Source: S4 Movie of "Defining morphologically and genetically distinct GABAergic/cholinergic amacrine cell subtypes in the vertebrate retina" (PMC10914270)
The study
The authors examine retinal amacrine cells that carry both GABAergic and cholinergic markers in larval zebrafish, using gene disruption, imaging and behaviour, and ask what these cells contribute to responses to moving stimuli.

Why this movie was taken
It is one example from the optokinetic reflex test, in which eye movements are recorded while drifting gratings are projected on a surrounding cylinder screen. The larva is 7 days old, TgBAC(bhlhe23:mNeonGreen), injected at the one-cell stage with Cas9 and guide RNAs against bhlhe22 and bhlhe23 to ablate bhlhe22+ amacrine cells (label: "bhlhe22+ type-ablated"). A control-guide larva is in a separate movie. It is unanaesthetised, body held in agarose, with agarose removed around the eyes and rostrum. Single greyscale view; the mNeonGreen reporter is not shown as a colour. Recording was at 30 frames/s, with 5 s blank before and after the grating; no clock is printed, many file frames are repeats, and playback speed is uncertain. Scale bar 100 µm.

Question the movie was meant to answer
How do the two eyes move, if at all, over the recording, and how often and how far?

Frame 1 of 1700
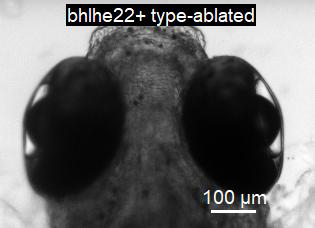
The larva's two eyes are at rest, both aimed outward and slightly toward the snout at nearly mirror-image angles, with no shared deviation to one side. Each is a cup of retina made opaque by its pigmented epithelium, with the lens bulging at its outer face and clear fluid-filled gaps on either side beneath the cornea. The lens and gaps turn with the eye, so they will report its rotation.

Normally, photoreceptors pass a drifting pattern through bipolar cells to direction-selective ganglion cells. In other vertebrates, starburst amacrine cells, which release both GABA and acetylcholine, supply the asymmetric inhibition that creates this selectivity. Ganglion cell output reaches the pretectum, then oculomotor and abducens neurons that drive the horizontal eye muscles. The result is slow conjugate following, interrupted by fast resets.

Here bhlhe22 and bhlhe23 were targeted to remove bhlhe22+ amacrine cells, so the test is whether that loop still works without them. The loss itself cannot be seen in this view, and any cells that escaped editing would be hidden. Overall eye form looks intact, so there is no obvious gross defect to explain a poor response. The recording probably begins in the blank period, and one frame cannot show whether the eyes can move.

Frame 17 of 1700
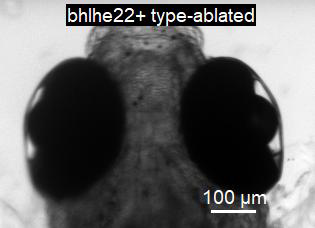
The larva makes a brief movement of its eyes and then its whole head just after the light on its eyes changes, so this is not evidence of visual tracking. The sheen on the front of both globes, probably light from the screen, goes out by about frame 4 and flickers back briefly near frame 10. By frame 13, with the head still sharp, one eye has turned its front edge outward by about 4 degrees while its partner hardly moves. Only then does the snout drop out of focus and shift slightly sideways, as a small roll or pitch of the head would make it do.

The small eye turn is therefore probably real, although the later tilt prevents a reliable measurement.

The cause could be a startle-like or arousal response to the light going out or flickering, since larval zebrafish respond to sudden dimming. A spontaneous body twitch or jaw movement remains possible, since the animal is awake and its rostrum is free. No pattern moves across the globes, so this shows motor activity but says nothing yet about retinal motion detection.

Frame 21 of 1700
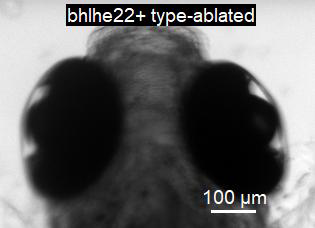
Both eyes end up angled a few degrees further toward the snout, roughly mirror-symmetrically, while the head is still moving. In each eye the front fluid gap moves toward the midline and the rear of the globe swings outward. This is a converging pattern. Optokinetic following would be conjugate, with one eye turning toward the nose as the other turns toward the tail, so it does not look like a response to a grating.

The head shifts sideways first, then the convergent posture becomes clearer, and the skin pigment spots between the eyes go out of focus. Renewed pitch of the head could produce part of the apparent turn. If the rotation is real, the medial rectus muscles probably contracted on both sides, perhaps with the same spontaneous motor burst that moved the head. Larvae also converge their eyes when hunting, but nothing here shows prey-directed behaviour.

This suggests that the eyes can move, but does not test retinal motion detection.

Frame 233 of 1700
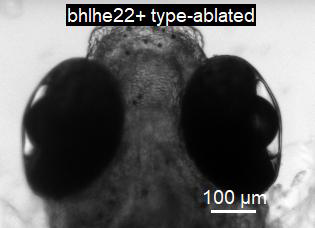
The larva settles back to rest, and its eyes hold still for as long as nothing moves around it. The head is sharp again by about frame 28, but the eye that had turned most toward the snout, the one with the more exposed lens, takes until about frame 34 to swing back its last 4 degrees or so. The convergence at frame 21 was therefore partly head tilt and partly real rotation, probably a brief medial rectus contraction.

The globes stay dark until about frame 64 and are then evenly lit from about 67 to 217, probably the opening 5 s blank; if so, about 30 file frames make a second. Throughout, each eye keeps its angle within about a degree. Steady gaze in larval fish is known to rely on balanced tonic firing of the eye motor neurons, supported by hindbrain integrator circuits, so stillness here is not paralysis.

From about frame 220 light bands sweep across both globes toward the exposed-lens eye's side, most likely the grating in motion. By 233 that eye has turned about one degree outward and its partner about one degree toward the nose, the same way as the bands. This may be the first sign of following.

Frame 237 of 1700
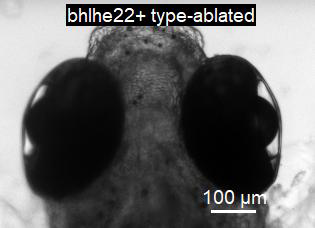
The exposed-lens eye keeps creeping outward, toward the tail, in the direction the grating bands are moving, so this is probably the start of weak optokinetic following. It turns only about one degree in this interval, and about 2.5 degrees since the bands appeared near frame 220. Its partner holds the roughly one degree of nasal turn it has already made. The skin pigment spots and snout stay sharp and in place, so this is probably real rotation of the globe.

An outward turn like this would need more lateral rectus pull, driven by the abducens nucleus, with less medial rectus tone. The turn has built gradually over about 15 file frames, without a jump, as a slow phase should. A full conjugate response would turn the partner further toward the nose, so the drive to the two eyes looks weak and uneven. Such a small drift could still be spontaneous, but its onset with the bands favours a visual cause. If it is following, it should go on in the same direction and be interrupted by fast turns the opposite way.

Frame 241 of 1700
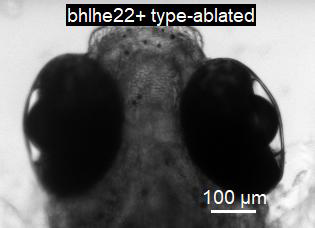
The larva makes a fast, conjugate eye movement, most likely a saccade and probably the first optokinetic reset. The partner of the exposed-lens eye swings outward toward the tail by about 14 degrees, its front fluid gap shifting outward and its rear gap inward. The exposed-lens eye turns about 8 degrees toward the nose, so both rotate the same way, against the movement of the grating bands. The pigment spots between the eyes hardly shift and the snout only slightly, so head tilt cannot explain most of this.

In larval fish, a hindbrain burst command typically drives abducens motor neurons to one lateral rectus, while internuclear neurons recruit the opposite medial rectus. This motor circuit is therefore working here, though unequally between the eyes, and paralysis is ruled out.

The small outward drift at frame 237 is reversed, as a fast phase does to a slow phase. In larval zebrafish, conjugate saccades opposite to whole-field motion are typical optokinetic fast phases (PMC7618497). The slow drift before it was only 1 to 2.5 degrees, though, so a spontaneous saccade remains possible; renewed drift with the bands would favour a reset.

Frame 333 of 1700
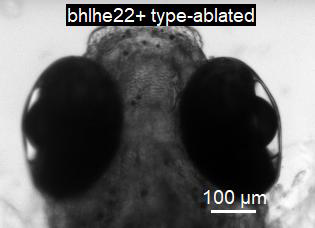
The larva follows the grating with a run of slow, conjugate drifts, each cut short by a fast reset. In each drift the exposed-lens eye turns outward while its partner turns toward the nose, the same way as the light bands crossing the globes. The drifts grow from about 5 degrees (frames 241 to 253) to about 8 (256 to 280), then to about 15 degrees in the exposed-lens eye and 8 in its partner (283 to 331). Between them the eyes jump back within about three file frames near 255 and 282, and another reset begins near 333. The skin pigment spots barely move, so head tilt explains little of this.

This is optokinetic nystagmus: paired lateral and medial rectus drive builds slowly, then a hindbrain burst recentres the eyes. Direction information is therefore reaching the pretectum, perhaps through cells that escaped ablation or circuits that do not need them. Leaking gaze after spontaneous saccades would also drift back, but the later drifts carry the exposed-lens eye well past its resting angle, which a leak toward centre should not do.

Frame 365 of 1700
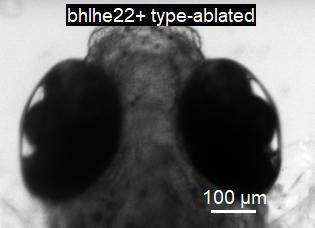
The larva completes a fast reset, follows the grating once more, and then makes a vigorous whole-head jerk, probably a swim or struggle attempt. By frame 337 the exposed-lens eye has finished its quick turn toward the nose. From there to 355 it drifts outward by about 10 degrees and its partner drifts about 4 degrees toward the nose, both with the grating bands, so the slow phase is real but uneven between the eyes.

By frame 358 the head and both globes smear together, as expected if trunk muscles, driven by hindbrain and spinal circuits, swing the restrained body faster than one exposure can freeze. By 365 the blur is mostly over, but the snout and skin pigment spots remain soft. Both front fluid gaps now lie nearer the midline and both rear gaps farther out, an apparent convergence of roughly 5 to 10 degrees. Tilt probably explains much of this, although co-contraction of the medial recti, or a saccade during the jerk, is possible. Moving gratings are known to evoke swimming as well as eye movements in larval fish, so the jerk could be visually driven or spontaneous.

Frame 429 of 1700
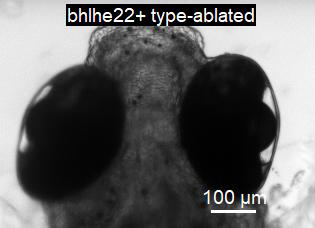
The eyes make the largest slow conjugate movement so far, following the grating bands and then stalling. The head is sharp by about frame 367. From then the exposed-lens eye turns outward by about 17 degrees, nearly all of it by frame 403, and its partner turns about 11 degrees toward the nose, slowing by about 418. The skin pigment spots stay nearly still, so most of this is rotation of the globes rather than relief from tilt.

The exposed-lens eye's lateral rectus and its partner's medial rectus are thus shortening together, in the same direction as the earlier slow phases and the moving bands. That repeated match strengthens the case that motion signals still reach the pretectum, through escaped cells or other retinal circuits.

For the last 25 or so file frames the exposed-lens eye barely moves while the bands keep drifting, and no fast reset has come yet. The eyes may be near the edge of their range, with the burst command delayed. Recovery of gaze after the struggle, set by the hindbrain integrator, could have added to the drift.

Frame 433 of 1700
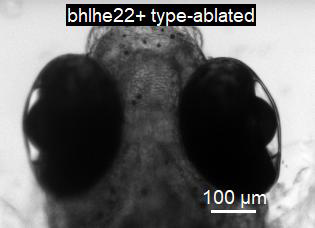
The larva makes a fast, conjugate eye movement, larger than the saccade at frame 241 and in the same direction. Within four file frames, the less exposed-lens eye swings outward toward the tail by roughly 20 to 25 degrees, going from nose-aimed to facing nearly straight sideways, while the exposed-lens eye turns about 15 degrees toward the nose. The skin pigment spots and snout shift only slightly, so a small head movement explains little of this.

A hindbrain saccadic burst probably recruited one lateral rectus and the opposite medial rectus together. It runs against the grating bands and reverses the preceding slow drift, which took tens of frames, so it supplies the reset that was missing at frame 429. Slow following then fast reset completes another optokinetic cycle, a larger one than those up to frame 333. That makes surviving motion detection more plausible, through escaped amacrine cells or other circuits. A spontaneous saccade would look the same on its own, but it would have no reason to oppose the grating each time.

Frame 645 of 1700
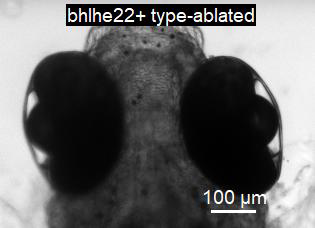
The larva reverses its gaze when the grating reverses, the clearest sign that it is following. After the saccade, the less exposed-lens eye turns toward the nose by about 17 degrees and its partner outward by about 14, with the bands crossing the globes, until about frame 520. The bands then change direction, and within a few file frames both eyes turn back the other way. By 645 the less exposed-lens eye has swung outward by about 27 degrees, to face slightly tailward, and its partner has turned about 15 degrees toward the nose. The skin pigment spots stay nearly still, so the globes themselves are turning.

The return takes over 100 frames and contains no fast step. Drive to each lateral and medial rectus pair therefore shifts gradually as one muscle relaxes and its antagonist shortens. Spontaneous wandering is unlikely to turn at the same moment as the stimulus. Direction signals for both ways probably still leave the retina, through escaped amacrine cells or circuits that do not need them. In the new direction, however, no fast reset has yet recentred the eyes.

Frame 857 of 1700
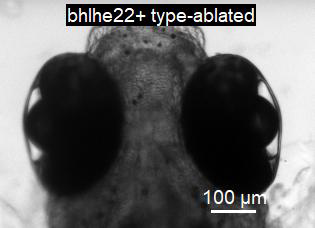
The larva stops following although the grating is still moving, and starts again only after the grating reverses. By about frame 690 both eyes have come to the end of the slow sweep that began at 520, and they stay there, deviated to the same side. While the bands continue in that direction to about 820, neither eye follows further or resets; the less exposed-lens eye instead slips about 5 degrees back against the bands. Intact larvae usually reset and continue, so both the slow drive and the burst that should recentre the eyes seem to be missing here.

Near 820 the bands reverse. Both eyes then begin a slow turn with them, gently at first and faster from about 840. By 857 the less exposed-lens eye has turned about 5 degrees toward the nose and its partner about 5 outward, with the skin pigment spots hardly moving.

Holding an off-centre gaze needs sustained, unequal drive to each lateral and medial rectus pair, probably maintained by the hindbrain integrator. The final turn is gradual and timed to the stimulus, so following has probably resumed.

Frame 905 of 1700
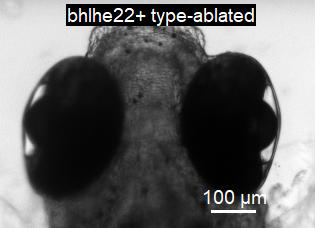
Both eyes keep turning slowly together in the direction they had begun by frame 857, with the grating bands, so the larva is in a slow following phase rather than letting gaze relax toward centre. Over about 48 file frames the less exposed-lens eye rotates roughly 12 degrees toward the nose while its partner turns outward by about 11 degrees, in small graded increments with no fast reset. That is about 7 degrees per second if 30 file frames make a second. The skin pigment spots stay sharp and nearly still, so the globes themselves are turning.

The exposed-lens eye passes well beyond its resting angle, which passive recentring should not do. Its lateral rectus and its partner's medial rectus are therefore probably receiving rising drive. With the bands moving the same way, this is best read as a following phase after a long pause: optokinetic drive that comes and goes, perhaps from escaped amacrine cells or retinal circuits that do not need them.

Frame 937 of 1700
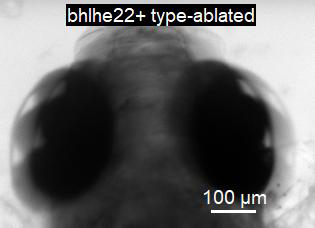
The larva makes a large conjugate reset, follows the grating again briefly, then makes a vigorous whole-head jerk. Within about three file frames of frame 904, the less exposed-lens eye swings about 15 degrees outward while its partner turns about 16 degrees toward the nose. This opposes the grating bands and the preceding slow phase, with the skin pigment spots almost still. Its direction matches the earlier resets, consistent with another hindbrain burst to one lateral rectus and the opposite medial rectus.

Both eyes then drift back with the bands until about frame 925, by about 12 degrees in the less exposed-lens eye and 5 in its partner, so following resumes at once. Near 930 they turn quickly the other way, by about 5 and 7 degrees, just as the front of the head begins to soften. Saccades often accompany swim bouts in larval zebrafish (PMC7618497), so one motor burst may have driven both. By 937 head and globes are doubled and smeared, probably as trunk muscles drive a swim or struggle attempt. Eye position cannot be read during the jerk, and nothing shows whether the grating evoked it.

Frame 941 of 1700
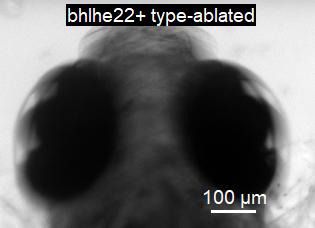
The larva is still jerking its head, and the change over these few frames belongs to the head rather than to gaze. At 937 each globe appears twice, with a second, fainter copy of its outline and fluid gaps lying farther out on one side, as happens when the head swings between two positions within one exposure. By 939 to 941 the copies lie closer together and the doubled edges of the snout draw in. The swing is therefore becoming smaller, as expected if the trunk muscles begin to relax and the agarose and body elasticity return the head.

Eye rotation cannot be read from doubled outlines, so neither following nor reset can be identified. The snout and the skin between the eyes remain soft, so the head has not come to rest. Retraction of the globes by co-contracting eye muscles, or a jaw movement, could contribute but cannot be separated from the swing. This interval neither supports nor weakens residual tracking.

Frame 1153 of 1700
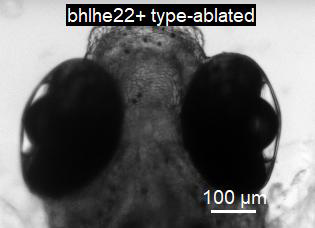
The larva's gaze swings over to one side after the jerk and then holds there, even though the grating keeps moving. The head is sharp by about frame 946. From then until about 991 the exposed-lens eye turns slowly outward by about 13 degrees, and its partner, already turned toward the nose, adds about 4 degrees. This runs with the grating bands and may be following, although recovery from the struggle could also carry gaze this way.

From about 991 to 1117 neither eye follows or resets. Both slip only 2 or 3 degrees back, against the bands, so unequal drive to the horizontal recti is being held almost steady, probably by the hindbrain integrator. Intact larvae would normally reset and continue, so this second long stall suggests that motion drive fades when the eyes are off-centre and that the burst is not triggered.

Near 1120 the bands reverse. The less exposed-lens eye then begins to turn outward, by about 5 degrees at 1153, and its partner about one degree toward the nose. The turn is gradual and in the new direction of the bands, so it may be weak following; gaze slipping toward centre would go the same way.

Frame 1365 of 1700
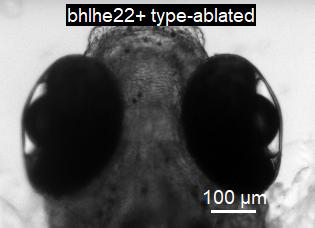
Both eyes drift slowly back together to their symmetric resting posture, in the new direction of the grating, and stop there. The less exposed-lens eye turns outward by about 5 degrees and its partner roughly 9 degrees toward the nose, with the skin pigment spots and snout in place. Most of the turn is done by about frame 1261; the rest fades to a degree or two, and no fast reset is visible.

A slowing approach to centre fits a leaky hindbrain integrator: the unequal drive to each lateral and medial rectus pair decays, and elastic tissue pulls the globes back. Larval zebrafish gaze slips this way in the dark, with time constants of a few seconds (PMC5050213). Yet gaze had been held almost steady off-centre until the grating reversed near 1120. The reversal may have removed a visual drive that was holding it, or added a weak one the other way.

The bands are still crossing the globes when the eyes stop at centre, and the eyes do not go past it as they did after frame 520. Any following in this direction is now too weak to move gaze off centre.

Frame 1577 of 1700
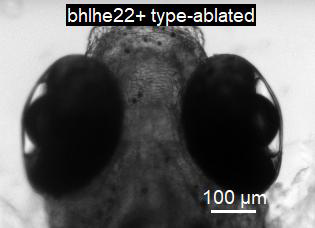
The larva holds its gaze near the symmetric resting posture, at first while the grating is still moving, so for that stretch it is failing to follow. The bands continue across the front of the globes until about frame 1420, yet the lenses and fluid gaps change angle by no more than about a degree, with no cumulative drift and no reset. That would fit motion drive too weak or intermittent to sustain tracking after amacrine cell loss, although low arousal or adaptation to the grating could look similar. The earlier saccades exclude lasting paralysis.

The globes then go dark from about 1425 to 1480 and are evenly lit from about 1483, which probably marks the end of the grating and the start of the closing blank. The eyes stay equally still through these changes. With nothing moving, stillness is expected, and balanced tonic drive to the lateral and medial rectus muscles is probably keeping both globes in place. The slip toward centre had therefore finished before the grating ended.

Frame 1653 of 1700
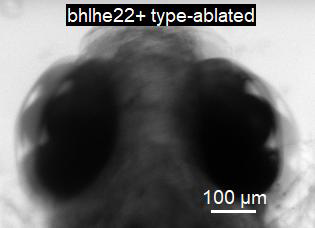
The larva keeps its eyes still under steady light, then makes another vigorous head jerk, probably a swim or struggle attempt. Through about frame 1648 the lenses and fluid gaps hold their near-symmetric angles within about a degree, with no slow phase or reset, so tonic drive to the lateral and medial recti still appears balanced. The globes are evenly lit without moving bands until about 1630, so this is probably the closing blank and the stillness is not failed following.

The light then goes out, near 1633, and returns near 1645. By 1651 the less exposed-lens eye has turned quickly outward by about 8 degrees and its partner about 2 toward the nose, as the head begins to soften.

By 1653 the head and both globes are doubled, with two copies of the fluid gaps in one eye. Trunk muscles probably swung the restrained head sideways within one exposure, so eye rotation cannot be read. The jerk starts only a few file frames after the light returns, so it could be a visual startle or arousal response. Similar jerks occurred while the grating moved, so a spontaneous burst remains possible.

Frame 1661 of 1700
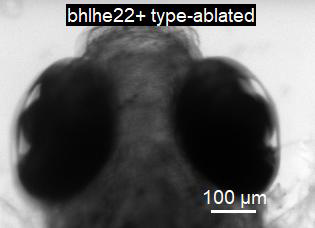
The larva's head jerk ends, probably as the trunk muscles relax and the agarose and body elasticity bring the head back. Through frame 1656 the snout and both globes are still smeared between two positions, but by 1660 each eye has a single, fairly sharp outline. The eye whose gaps were most widely doubled settles close to its outer copy, so the struggle was brief and left the head roughly where it had been. The snout stays soft with faint double edges, so some tilt or motion remains.

One eye's pair of fluid gaps now lies about 10 degrees closer to the body axis than its partner's, and the snout sits slightly toward that eye's side. A few degrees of head yaw could produce this asymmetry with near-symmetric gaze. A small conjugate turn during the jerk is possible but cannot be separated. No slow phase or reset can be identified, so this interval says nothing about motion detection.

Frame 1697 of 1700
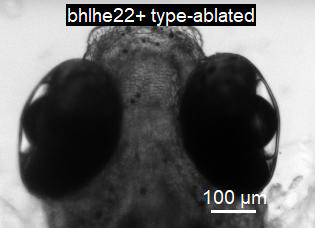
The larva recovers from the struggle, and both eyes settle into a shared deviation to one side and hold there. The snout and skin pigment spots are sharp again by about frame 1663 to 1667. From then until about 1690 the exposed-lens eye turns outward by roughly 6 to 7 degrees while its partner turns 4 to 6 degrees toward the nose. With the head sharp, most of this is real conjugate rotation; relief from tilt contributes mainly in the first few frames. Neither eye then drifts or resets.

The globes are lit steadily with no moving bands, so this slow turn needs no visual motion. Unequal drive to the horizontal recti, set by the hindbrain integrator as the struggle ends, would produce and hold it. The earlier struggles were also followed by gaze deviated this way, so part of the drifts by frame 429 and after frame 941 may also have been recovery rather than following, although those were about twice as large and ran with the grating. Overall, the eye-movement machinery works and the larva can follow, but it stalls for long periods.

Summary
In the optokinetic reflex, retinal direction signals reach the pretectum, which drives paired horizontal eye muscles through oculomotor and abducens neurons. The eyes follow slowly together, then reset quickly. Starburst amacrine cells shape direction selectivity in other vertebrates; here bhlhe22+ amacrine cells were targeted.

Light on the front of the globes shows when the stimulus ran. After an early head movement near a brief light-out (frames 13–25), the eyes held still under even light (67–217). Light bands, most likely the grating, moved from about 220 to 1420 and reversed near 520, 820 and 1120. The larva first followed in repeated cycles, with fast resets near 241, 255, 282, 333 and 433 and a head jerk near 360. It reversed with the grating at 520, stopped by about 690, and held gaze off-centre. It followed again from about 820, reset near 906, and jerked near 937. Gaze then swung to one side and stalled from about 991 to 1117. After the last reversal it drifted to centre by about 1261 and stayed there while the grating continued. A final jerk near 1653 came just after the light returned.

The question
Both eyes can move, usually together but unequally. I saw six clear fast resets during the grating, of roughly 4–22 degrees per eye, all opposite to the grating's first direction. Slow phases of about 5–17 degrees in that direction filled most of frames 241–520 and 820–925. In the other direction there was one long sweep after 520 (about 27 and 15–17 degrees in the two eyes) and one weak drift after 1120 (about 10), neither ending in a reset. Following was nearly absent from about 690 to 820, 991 to 1117 and 1261 to 1420.

In the control larva's movie, the eyes kept cycling through the whole grating, with about 16 resets, in both directions. The movie therefore answers the question well for this animal: following is present but fails for long stretches. Jerks hide eye position briefly, and drift after them may not be visual. The bands are reflected light, not a stimulus record. One larva of each kind cannot show that ablation caused the difference, and the extent of cell loss is not visible.

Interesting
1. Slow following occurred both ways, but fast resets only one way. The control reset in both. This could mean weaker motion drive for one direction, or a biased burst generator. Confidence is high for the pattern in this larva, low for the cause. More larvae with each grating direction, and spontaneous saccades in darkness, would separate these.

2. When it followed well, this larva was about as fast as the control: near 7 degrees per second around frames 841–904, if 30 file frames make a second. The deficit here looks more like stalling than uniformly slow eyes. Stalls began with gaze off-centre, and one ended as the grating reversed, at 820; near 1120 a reversal again started a drift, but only back to centre. The motion signal may fade or adapt, or may fail to trigger the burst. Confidence is moderate for the pattern, low for the cause. Imaging pretectal and hindbrain burst neurons during stalls would test this.

3. Gaze was deviated to the same side after the jerks near 360, 937 and 1653, the last without a grating. The last two jerks began with a quick eye turn the other way. Swim commands may feed the burst and integrator circuits. Confidence is moderate for the posture, low for the cause. Eye angle could be aligned to tail movements in the dark, with hindbrain calcium imaging.

